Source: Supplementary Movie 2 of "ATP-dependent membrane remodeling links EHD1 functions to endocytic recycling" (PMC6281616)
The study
The authors ask what the ATP-binding, dynamin-family protein EHD1 does to membranes. They combine rescue tests in C. elegans, purified human EHD1 added to artificial lipid tubes, and computer simulations. This movie contains no cells, only lipid and purified protein.

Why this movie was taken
Most of the tube experiments use tubes stuck to a coated glass coverslip. The same preparations also contain tubes that float in solution and are free to move, and these were used to check whether attachment to the glass affects what is seen. EHD1 is flowed in with ATP. Red is the membrane, which in the standard mix is DOPS, DOPC and the fluorescent lipid p-Texas Red DHPE (40:59:1); brightness reflects the amount of membrane in a tube. Protein is not shown in a separate colour, and whether it carried an EGFP tag here is not stated. Single panel, widefield or confocal not stated; 57 frames, clock 0.0 to 5.6 s, about 0.1 s apart. Scale bar 10 µm.

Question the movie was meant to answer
How do membrane tubes that are not attached to a surface behave when EHD1 and ATP are present?

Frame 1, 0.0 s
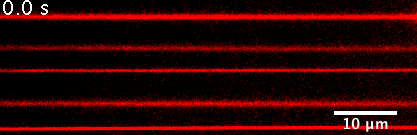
Five membrane tubes stand in for the tubular endosomes on which EHD1 works in cells. Each is a lipid bilayer rolled into a long cylinder, and its DOPS supplies the negative charge that EHD proteins favour. From other work, EHD dimers bind ATP, dock on negatively charged membranes and assemble into ring-shaped or helical filaments (PMC9741607). They resemble dynamin, but dynamin thins the membrane beneath its own GTP-driven coat, whereas ATP-bound EHD1 gathers membrane into bulges and leaves the stretches between them severely thinned until they break (PMC13282721). Bending resists narrowing of a tube while tension favours it. The experiment asks whether EHD1 with ATP leaves tubes intact, bulges and thins them, or severs them when glass does not hold them. A cut tube under tension should recoil, which a glued one could not do freely.

For now, all five tubes run unbroken across the field, nearly straight and with even p-Texas Red DHPE signal along their length, so no bulge, constriction or cut is evident. The straightness suggests they are stretched between distant anchors. Three are crisp; the other two are dimmer and blurred, probably because they float out of focus or fluctuate, so their dimness cannot be read simply as less membrane. With the protein invisible, whether EHD1 has already bound is unknown.

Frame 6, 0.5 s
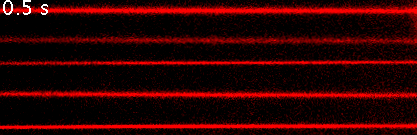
The tubes are still intact, and their free movement now shows directly. All five move sideways in the same direction at a fairly steady pace, but by different amounts: the middle three travel roughly 1.1–1.4 µm in half a second, the lowest only about 0.3 µm. Stage drift would shift them equally, so the tubes are moving independently in the fluid, probably carried by the buffer flow that delivers EHD1 and slowed differently by their height, tension or distant anchors. Each stays nearly straight while moving, as expected of a long tether under tension that bows too gently to show within the field.

The second tube from the bottom sharpens and brightens along its whole length by about 0.4 s. That uniform change fits a tube rising or sinking into focus, supporting the earlier reading of its blur; EHD1 scaffolds would more likely produce local thin and bulged stretches. No such stretch, nor any cut, is evident yet.

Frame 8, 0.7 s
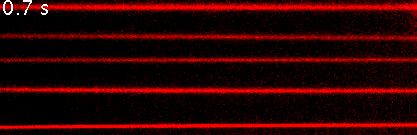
The five tubes are still being carried sideways through the buffer, unbroken, with no sign yet that EHD1 has remodelled them. The upper four keep moving in the same direction by similar amounts, while the lowest moves only about a seventh as far. It stays sharp, so it may lie nearer an anchor or closer to the glass, where flow is slower, or be held under higher tension.

The middle tube dims and broadens along its whole length within about 0.1 s, while its dim upper neighbour becomes slightly crisper. Thinning by a rise in tension or by a protein coat would lower the p-Texas Red DHPE signal without widening the line, and bleaching would not spare the neighbour. The middle tube has therefore most likely drifted out of focus, or is fluctuating faster than the exposure, as freely floating tubes can. The graininess along the dim tubes changes from frame to frame with no consistent displacement, so it is probably noise rather than EHD1-driven bulges or constrictions.

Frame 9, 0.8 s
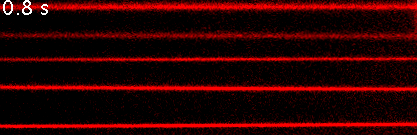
The tubes are still intact, and the middle one has recovered the sharpness it had just lost. Within about 0.1 s it narrows and brightens evenly along its length, while its upper neighbour spreads and dims. So quick and uniform a reversal supports the earlier reading that the middle tube had moved out of focus or fluctuated faster than the exposure, rather than lost membrane. It also favours a rapid wobble over slow sinking. An EHD1 scaffold would be expected to leave thin and bulged stretches that persist.

The second tube from the bottom now shifts sideways roughly three times as far as the middle tube, and the lowest barely moves. Neighbours only micrometres apart therefore respond separately, probably because uneven flow and thermal fluctuation act on tubes under different tension. None shows a gap, a recoiling end or a lasting constriction, so EHD1 may not yet have bound, or its coat may still be too sparse to reshape them.

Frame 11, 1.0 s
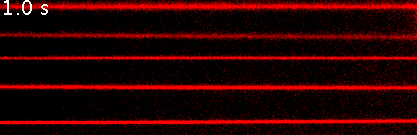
The tubes remain unbroken, but the lowest one, until now the slowest, becomes the fastest, moving more than twice as far as the middle tube, in the same direction as before. The second from the bottom slows sharply after its recent burst, and the topmost hardly moves. This switch weakens my earlier suggestion that the lowest tube was held back by a lasting cause such as a nearby anchor, closeness to the glass or high tension. More likely each tube follows local flow that changes within tenths of a second, with thermal fluctuations added.

The dim tube, second from the top, tilts slightly: one side of the field stays put while the other shifts a little against the general drift. This suggests a gentle bend or a swing about a distant attachment, as a free tether can make. Its p-Texas Red DHPE signal shows no lasting gap or bulge, and none of the tubes has a recoiling end, so EHD1 remodelling is still not visible.

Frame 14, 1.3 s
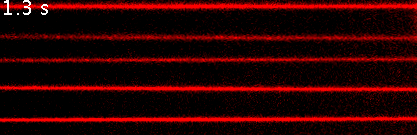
The tubes remain intact, but they no longer drift together. Between 1.2 and 1.3 s, the lowest tube and its neighbour move sharply toward each other, closing roughly a tenth of their gap. The neighbour had been creeping the other way until then, so it reverses within about 0.1 s. Meanwhile the middle and dim upper tubes shift slightly away from the topmost, which hardly moves. A single steady buffer flow, which I earlier favoured, cannot account for this. Each tube is probably undulating sideways between its own distant attachments, with uneven local flow adding to thermal motion. One approach is no evidence of attraction between tubes.

The middle tube blurs, sharpens and blurs again along its whole length, which again fits out-of-plane movement rather than lasting membrane loss. The p-Texas Red DHPE signal shows no persistent bulge or thin stretch and no tube has a severed end, so any bound EHD1 has not yet visibly remodelled the membrane.

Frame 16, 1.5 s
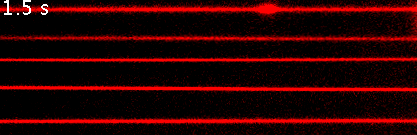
A concentrated mass of membrane is now racing along the topmost tube, the first event beyond drifting. It enters from outside the field at about 1.4 s and covers roughly a third of the visible length in the next 0.1 s, far faster than any sideways motion so far. Its strong p-Texas Red DHPE signal and greater width mean much more lipid than in the tube itself. Because it arrives from elsewhere, it did not swell in place.

It could be a bulge sliding along the tube, lipid displaced by an EHD1 coat, an attached vesicle carried by flow, or the recoiling end of a tube severed out of view. The speed suits recoil under tension, but this tube still runs unbroken behind the mass. Recoil would therefore probably require a second tube lying alongside, which is not resolved here. EHD1-driven cutting is thus possible, not shown.

The other four tubes stay intact, and the middle one regains sharp focus.

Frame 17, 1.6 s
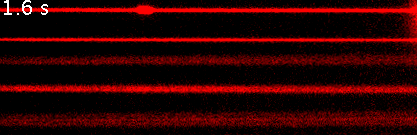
The membrane mass keeps running along the topmost tube at almost undiminished speed, covering nearly another third of the visible length in 0.1 s. The tube is continuous both ahead of it and behind it, so the mass is not the end of this tube. It also stays compact and gains no obvious p-Texas Red DHPE signal, although it is probably too bright to judge. A recoiling end should swell as it gathers lipid, so this slightly favours a sliding bulge or a carried vesicle, without excluding recoil of an unresolved second tube.

A diffuse glow beside the top two tubes, faintly present at the upstream edge of the field since the start, about doubles in brightness. It does not travel inward with the mass, so it is probably a standing out-of-focus membrane structure just beyond the field, now closer to focus, rather than a new arrival.

The top two tubes sharpen as the lower three broaden and dim along their whole lengths. Such opposite, simultaneous changes suggest a shared vertical displacement or focus shift across tubes at different heights. EHD1-driven thinning would not broaden them, and no cut is visible.

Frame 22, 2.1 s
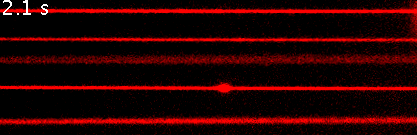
The tubes are sliding lengthwise, and membrane masses travel the same way. One mass leaves along the topmost tube after 1.7 s, and by 1.9 s another is running along the second tube from the bottom. The newcomer was absent at 1.8 s; its steady pace, about a sixth of the visible length (11 µm) per 0.1 s, places it just outside the field then, so it again arrived rather than swelled in place. It keeps its size, with tube continuous on both sides.

Meanwhile a faint unevenness along the top two tubes shifts in the same direction, by roughly 12 µm per 0.1 s on the topmost and 15 µm on its neighbour. Displacement that consistent is unlikely to be noise, so the membrane of these tubes is itself moving along its axis. The masses therefore need not be recoiling ends; they could be bulges or attached vesicles carried by tubes drawn along by buffer flow or tension. Whether EHD1 made them cannot be seen.

The diffuse glow brightens to about 1.8 s and fades again without leaving the edge, as a structure passing through focus would. Most tubes blur and re-sharpen with it, although the middle one stays blurred, which fits a shared focus shift acting on tubes at different heights.

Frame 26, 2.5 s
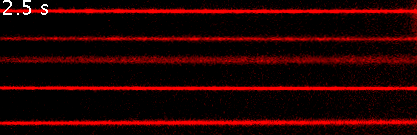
The second membrane mass finishes its run along the second tube from the bottom, leaving the field after 2.4 s with an intact tube behind it. It covers about a sixth of the visible length every 0.1 s, and the faint unevenness of this tube's own p-Texas Red DHPE signal advances by the same 11 µm per step, continuing after the mass has gone. The mass is therefore riding on a tube that slides as a whole, which argues strongly against a recoiling end passing alongside it.

The second tube from the top dims and becomes beaded between 2.2 and 2.5 s. Its brighter specks keep no fixed place because they all travel together, about 14–15 µm per 0.1 s in the same direction. Noise would not do this, so they are probably real accumulations of membrane. In other work, ATP-bound EHD1 gathers tube membrane into bulges and thins the stretches between them (PMC13282721), which would look like this; a pearling instability driven by tension could too.

The lowest tube sharpens, and its much fainter texture slides the same way at only about a quarter of the pace. Each tube is thus drawn along at its own speed in one shared direction. None is visibly cut.

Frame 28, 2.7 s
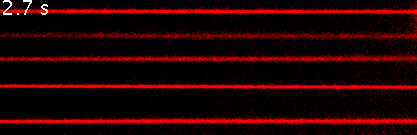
The tubes keep sliding lengthwise while they fluctuate, with no visible cut. The sliding slows at 2.6 s on four tubes at once, by about a quarter on the three faster ones and more on the lowest, and recovers by 2.7 s. Such a common dip points to a shared drive, probably buffer flow along the tubes, rather than separate recoils. Faint beading still travels along the second tube from the top as it sharpens at 2.6 s, so the specks are neither noise nor defocus, although their link to EHD1 is not shown.

Focus changes remain largely individual. The middle tube spreads into a faint band at 2.6 s and then narrows and brightens; the lowest does the same more mildly; the second from the top becomes thin and continuous before blurring again. The other two stay crisp, which argues against a large shared focus shift, although their bright signal could hide a small one. The lowest blurs more toward one end, as a tether would if it tilted out of the focal plane.

The second tube from the top also swings toward the nearly stationary topmost tube, closing about an eighth of their gap. No new membrane mass appears, and the diffuse glow stays at the field edge.

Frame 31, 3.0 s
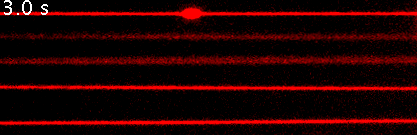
A third mass of membrane is travelling along the topmost tube, the same tube that carried the first. It is absent at 2.8 s, well inside the field at 2.9 s, and covers another third of the visible length by 3.0 s. The tubes themselves have sped up just beforehand: the texture on the topmost moves from about 11 to 19 µm per 0.1 s between 2.7 and 2.9 s, the second from the bottom accelerates alike, and the middle and lowest tubes slide faster too, though only about 4–5 µm. At the topmost tube's pace the mass would have been just outside the field at 2.8 s, so it is most likely carried by its sliding tube.

So simultaneous a surge suggests a pulse in a shared drive, probably buffer flow along the tubes. The mass gains no visible lipid and the tube continues ahead and behind, which fits a bulge or attached vesicle in transit and not a recoiling end. Whether EHD1 produced it out of view remains unknown.

The mass stays compact despite its speed, so each image of it was captured in much less than 0.1 s. Blur from fluctuation within one exposure is therefore less likely, and the middle tube's broadening and dimming at 3.0 s is more likely movement out of focus. No tube is visibly cut.

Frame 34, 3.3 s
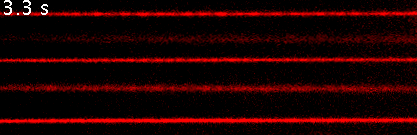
The third membrane mass leaves along the topmost tube, and mass and tube slow together: the mass covers a quarter, then a fifth, of the visible length in successive tenths of a second, and the tube's own p-Texas Red DHPE texture advances by the same distances. The mass is therefore lodged in or on a tube that slides as a whole. The second tube from the bottom slides at a similar pace by 3.2 s, so the drive is probably shared buffer flow that is now weakening.

The topmost tube becomes clearly beaded by 3.3 s. The beads lie a few micrometres apart and keep travelling along the axis after the mass has gone, so they are real membrane accumulations rather than noise or defocus. The tube stays narrow in the image yet loses about a seventh of its signal within 0.2 s, a loss the lowest tube does not share; the membrane per unit length is probably falling. Bulges with thinned stretches between them are what EHD1 with ATP produces in other work (PMC13282721), but stretching or a tension instability could do the same.

The lowest and middle tubes recover sharp signal after blurring, while the one between them blurs, so these remain individual fluctuations. None is visibly cut.

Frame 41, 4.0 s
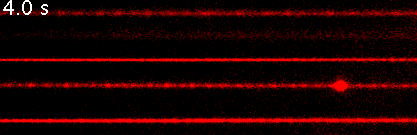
The topmost tube and the second from the bottom are now both plainly beaded, and both slide lengthwise with their beads. On the second from the bottom the small p-Texas Red DHPE beads, about 2.5 µm apart, keep their spacing as they advance 11–8 µm per 0.1 s up to 3.8 s, then brake abruptly to about 3 µm. A fourth mass, which this sliding would have kept just outside the field at 3.7 s, appears at 3.8 s and moves exactly with the beads. Over three-quarters of a field length of membrane passed in the half second before 3.8 s, so many of these beads arrived from outside the field; where they formed is not shown.

The topmost tube's beads slide faster, about 7–9 µm per 0.1 s from 3.7 s, while its line dims further without the lowest tube dimming alike. Membrane is thus being concentrated into bulges while the tube as a whole carries less of it. In other work EHD1 bulges the membrane beneath its oligomers and thins the stretches between (PMC13282721), so beading with thinning fits EHD1 action, though tension alone could cause pearling.

The middle and lowest tubes show only a faint texture that creeps the same way, so remodelling there is slight or unresolved. No cut is visible.

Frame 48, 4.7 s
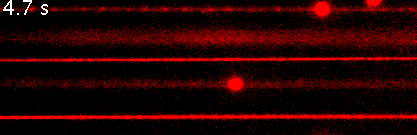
Membrane is now moving along several tubes at different speeds, and the topmost tube stays beaded as a fresh mass arrives. This mass enters at 4.4 s and advances 4–5 µm per 0.1 s, in step with the beads, which have slowed from about 9 µm. The tube's p-Texas Red DHPE line is still narrow but holds little more than half the signal it had at 2.5 s, while the lowest tube has lost almost none, so bleaching cannot explain it. The tube has probably thinned between bulges, as EHD1 with ATP does in other work, though stretching could contribute.

The fourth mass and the beads on its tube halve their pace together after 4.4 s, perhaps as the driving flow weakens. Those beads fade by 4.7 s, but the whole line broadens, so this is probably defocus.

The second tube from the top also carries a mass: a blurred, elongated one appears at 4.2 s only, absent 0.1 s before and after, so it either shot through or passed out of focus. From 4.5 s this tube brightens and by 4.7 s has also broadened, which simple defocus would not do; more membrane is probably arriving or the tube is slackening. Another mass, beside the topmost tube since 4.1 s, keeps its lengthwise position and is probably held separately. No tube is visibly severed.

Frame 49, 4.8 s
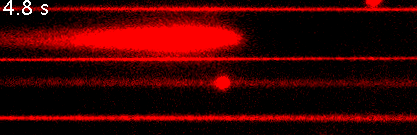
The second tube from the top is now visibly broken, the first severing in this movie. At 4.7 s its p-Texas Red DHPE signal still crossed the whole field. By 4.8 s more than two fifths of that length is empty, and a thick, elongated membrane mass ends at the gap. Earlier masses left continuous tube behind, so this is most likely a free end recoiling under tension and gathering lipid, its shape perhaps smeared by its speed and defocus. The brightening at 4.7 s was probably slackening or lipid pushed ahead of it. The break lies outside the field, so EHD1 scission is plausible, but spontaneous rupture or a slipped anchor would look alike.

The topmost tube loses its mass and beads within 0.1 s and becomes smooth and bright. Its bulges need not have dissolved: if this tube too has been released upstream, the mass could have been swept out of the field, more than 50 µm in 0.1 s, and at such speed beads a few micrometres apart would smear into an even line within one exposure. A sudden fall in tension is the other possibility. The fourth mass keeps creeping on with its beaded tube, and the other tubes remain intact.

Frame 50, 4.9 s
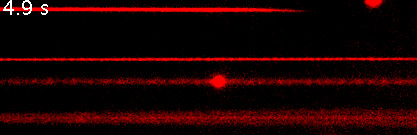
A second tube has now broken: the topmost tube ends within the field, its last quarter empty, although it was continuous 0.1 s earlier. Its p-Texas Red DHPE line carries well over half as much signal again as it did when beaded, as expected when a cut releases tension and the shortening cylinder widens. The smoothing at 4.8 s was therefore probably the start of this recoil. Its end tapers and fades instead of carrying a bulb, so it has not visibly gathered lipid; fast motion during the exposure or tilting out of focus could produce the taper.

The second tube from the top has vanished entirely within 0.1 s, its swollen end travelling at least 38 µm, which supports rapid recoil toward a distant attachment. Both retract in the direction in which the tubes had been sliding, so both were released on the upstream side. Neither break point was seen. EHD1 scission is plausible, but two losses so close together could also reflect a shared anchor failing.

The mass beside the topmost tube stays put, confirming separate holding. The middle tube stays intact, and the fourth mass has almost stopped, moving well under 1 µm as its beaded tube ceases to slide. The lowest tube broadens, probably out of focus.

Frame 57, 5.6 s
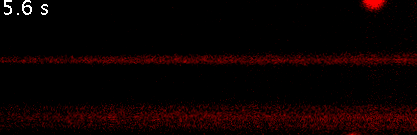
The second tube from the bottom is now lost too, so three of the five floating tubes have broken. First its lengthwise sliding reverses: after stopping at 4.9 s, the fourth mass moves back about 3.5 µm by 5.4 s, and the beads return with it when the tube sharpens. The middle tube's faint texture creeps back too. The shared drive, probably buffer flow, has thus ceased or reversed, and the stretched tubes may be springing back.

Between 5.4 and 5.5 s mass and beads vanish; the tube becomes smooth and brighter, with a tapering end, and by 5.6 s it is gone. This repeats the topmost tube's sequence, which had cleared completely by 5.0 s. The mass must have left at more than 380 µm/s unless it collapsed, so beads were probably swept out or smeared by recoil, although bulge lipid may also have spread into the shortening, widening cylinder.

The middle and lowest tubes remain continuous, though defocused, and another mass reaches the field edge beside the lowest by 5.4 s. Losses staggered over about 0.7 s, with an intact tube between them, weaken a shared anchor failure and favour separate releases. EHD1 oligomers that bulge the membrane and thin it in between until it breaks would fit, but the break points, the protein and a control without EHD1 are not shown.

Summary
Each tube is a negatively charged bilayer cylinder held under tension between attachments out of view. In other work, ATP-bound EHD1 gathers such membrane into bulges and thins the stretches between them until they break (PMC13282721), and a cut tube under tension should recoil.

From 0 to 1.3 s, five intact tubes drift and undulate sideways, moving in and out of focus. From 1.4 s compact lipid masses run along three of them, all in one direction, although one is seen for a single frame. From about 1.9 s the tubes can be seen to slide lengthwise the same way, at different speeds but with shared surges and lulls, and masses move in step with the tube that carries them. Travelling beads appear on the second tube from the top at 2.2–2.6 s and become clear on the topmost by 3.3 s and on the second from the bottom by 3.5–3.8 s. The topmost loses nearly half its signal at unchanged width between 2.5 and 4.6 s, while the lowest loses almost none. The second from the top breaks at 4.8 s, the topmost at 4.9 s. Sliding stops at about 4.9 s and slightly reverses; the second from the bottom breaks at 5.5 s. Each clears the field within about 0.1 s of its visible break. The middle and lowest tubes remain continuous at 5.6 s.

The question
Partly. With EHD1 and ATP present, unattached tubes move freely, three become beaded, and the same three break and retract. The beading is best seen at 3.8–4.6 s, where beads advance together, and the losses at 4.7–5.0 and 5.4–5.6 s. Bulging and breakage therefore do not require attachment to glass along the tube. Recoil is very fast, above roughly 380 µm/s for two tubes, so no gap with two ends stays in view; in the same study's movie of attached tubes, beads stay in place and a gap opens at only about 1 µm/s, leaving the swollen ends visible.

The movie does not show that EHD1 did the cutting. Every break point lies outside the field, the protein is invisible, and there is no tube without EHD1 or ATP. Flow pulling on the tubes, slipped anchors or light damage remain possible; the staggered losses argue only against one shared anchor failing.

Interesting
First, masses, beads and tube membrane move together lengthwise, from about 220 µm/s for the first mass to 30 µm/s and then a slow reversal for the fourth. I am sure of the shared motion from 2.3 s, less sure of its cause: axial buffer flow would explain the common surges, but unequal tension at the two ends could too. Stopping or reversing the flow would test this.

Second, beads disappear within about 0.1 s when a tube is released. Recoil fast enough to sweep them away or smear them within an exposure explains this as well as loss of tension or release of EHD1 scaffolds. Faster two-colour imaging of labelled EHD1 on a tube cut at a known point would separate these.

Third, the beaded tubes all broke, and one visibly lost membrane per unit length beforehand, whereas the two survivors showed only faint texture. This fits bulging with thinning as the route to breakage, but five tubes are few, bright signal hides bulges early on, and these tubes also slid fastest, so mechanical pulling is a confounder. Scoring many tubes in still buffer, with and without EHD1 or ATP hydrolysis, would test whether beading predicts breakage.

